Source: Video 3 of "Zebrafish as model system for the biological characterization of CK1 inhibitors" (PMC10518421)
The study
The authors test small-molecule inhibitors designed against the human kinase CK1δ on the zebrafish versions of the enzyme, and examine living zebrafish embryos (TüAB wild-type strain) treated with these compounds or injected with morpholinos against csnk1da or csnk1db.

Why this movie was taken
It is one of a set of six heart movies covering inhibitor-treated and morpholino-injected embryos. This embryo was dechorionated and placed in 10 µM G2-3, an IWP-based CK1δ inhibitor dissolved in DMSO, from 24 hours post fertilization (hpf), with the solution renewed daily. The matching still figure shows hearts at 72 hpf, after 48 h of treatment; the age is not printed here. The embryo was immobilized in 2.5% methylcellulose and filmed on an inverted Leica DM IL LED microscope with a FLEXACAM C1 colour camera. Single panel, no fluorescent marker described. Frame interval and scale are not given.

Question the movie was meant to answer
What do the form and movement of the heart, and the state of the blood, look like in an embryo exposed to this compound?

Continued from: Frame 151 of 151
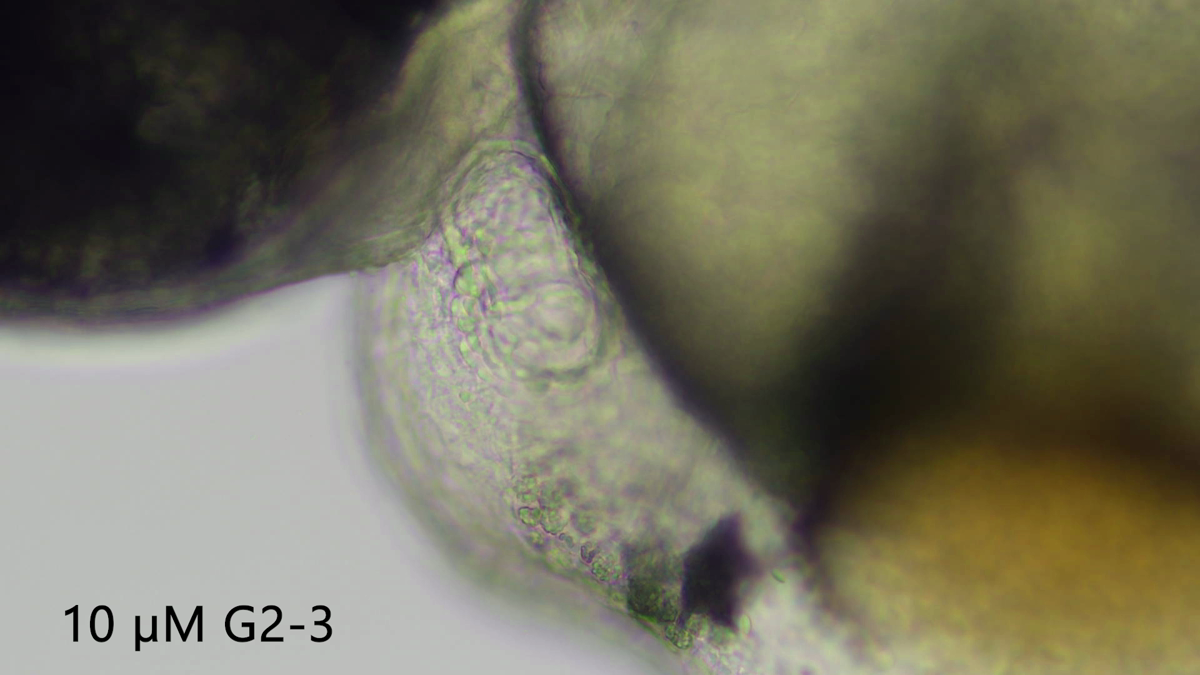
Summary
A zebrafish embryonic heart pumps by passing an electrical impulse from its inflow end through coupled muscle cells, so that the atrium empties into the ventricle before the ventricle contracts. The movie shows the end of one beat (frames 1–7) and three more, with lower-chamber contractions starting near frames 42, 87 and 135, at intervals of about 45 and 48 frames. Each time the lower chamber contracts first, its inner lining closing inside a scalloped muscle rim while it draws the upper part toward the tip. The upper part bunches and narrows from about six frames later (near 48, 93, 141). The lower chamber reopens while the upper part is still contracted (54, 100, 147), then the upper part releases and the tip extends (64, by 119, 151). Slack rest fills much of each cycle. The lower part is probably atrium and the upper ventricle; coarse mottling also marks the contracted head-end ventricle in the study's csnk1d-morpholino movies. A poorly looped single tube with delayed conduction could look similar. No blood cells visibly cross the heart, a probable blood pool stays against the yolk, and the pericardial bulge persists.

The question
The movie answers much of it, helped by the study's controls. Movement is clearest: the heart contracts in regular sequence but slowly. Its cycle of about 46 frames is more than four times that of the DMSO heart (about 11) and the control-morpholino heart (about 10), if all were filmed at one rate. At 25–30 frames per second that is about 32–39 beats per minute, against about 170 for wild-type embryos at 72 hpf (PMC13262856). Form is less certain: the heart looks compact and elongated, without clearly side-by-side chambers, in a wide pericardial cavity that suggests oedema (frames 1, 89, 151). For blood, haemoglobin tint fills the DMSO heart but never appears in this one. It is concentrated in a large blurred pool on the yolk side that neither empties nor refills with the beat, probably stalled red cells; individual cells there are too blurred to follow. The granular cells near the pigment cell are untinted and probably belong to the pericardial wall or skin. Weak pumping or blocked inflow could each explain the empty heart. With one embryo per condition, this fits an effect of G2-3 without proving it.

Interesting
First, the inner lining folds into two similar arches at each onset, and the pale gap outside it widens during the squeeze (frames 43–45, 89–91, 136–138). Retained cardiac jelly or cushion-like tissue could explain this, since jelly helps tubular hearts close their lumen (PMC6463132). The pattern is repeatable; the tissue identity is moderately uncertain. Endocardial and myocardial reporters with a hyaluronan sensor, compared with DMSO controls, would test it.

Second, the two parts pull on each other in turn: the lower chamber's contraction drags the upper part tipward (frames 43–45, 136–138), then the tip is pulled headward as the upper part contracts (frames 48–53, 93–97, 141–146). I am moderately confident, though tilting could contribute. Fast light-sheet imaging with calcium and membrane reporters would separate pull, tilt and conduction delay.

Third, the csnk1da- and csnk1db-morpholino hearts in the same set beat about every 10 frames, close to controls. The slow rhythm here may therefore involve stronger inhibition than knockdown gives, loss of both kinases at once, other targets, or general toxicity; one embryo each cannot decide. Treating several clutches over a dose range, and combining both morpholinos, would test this.

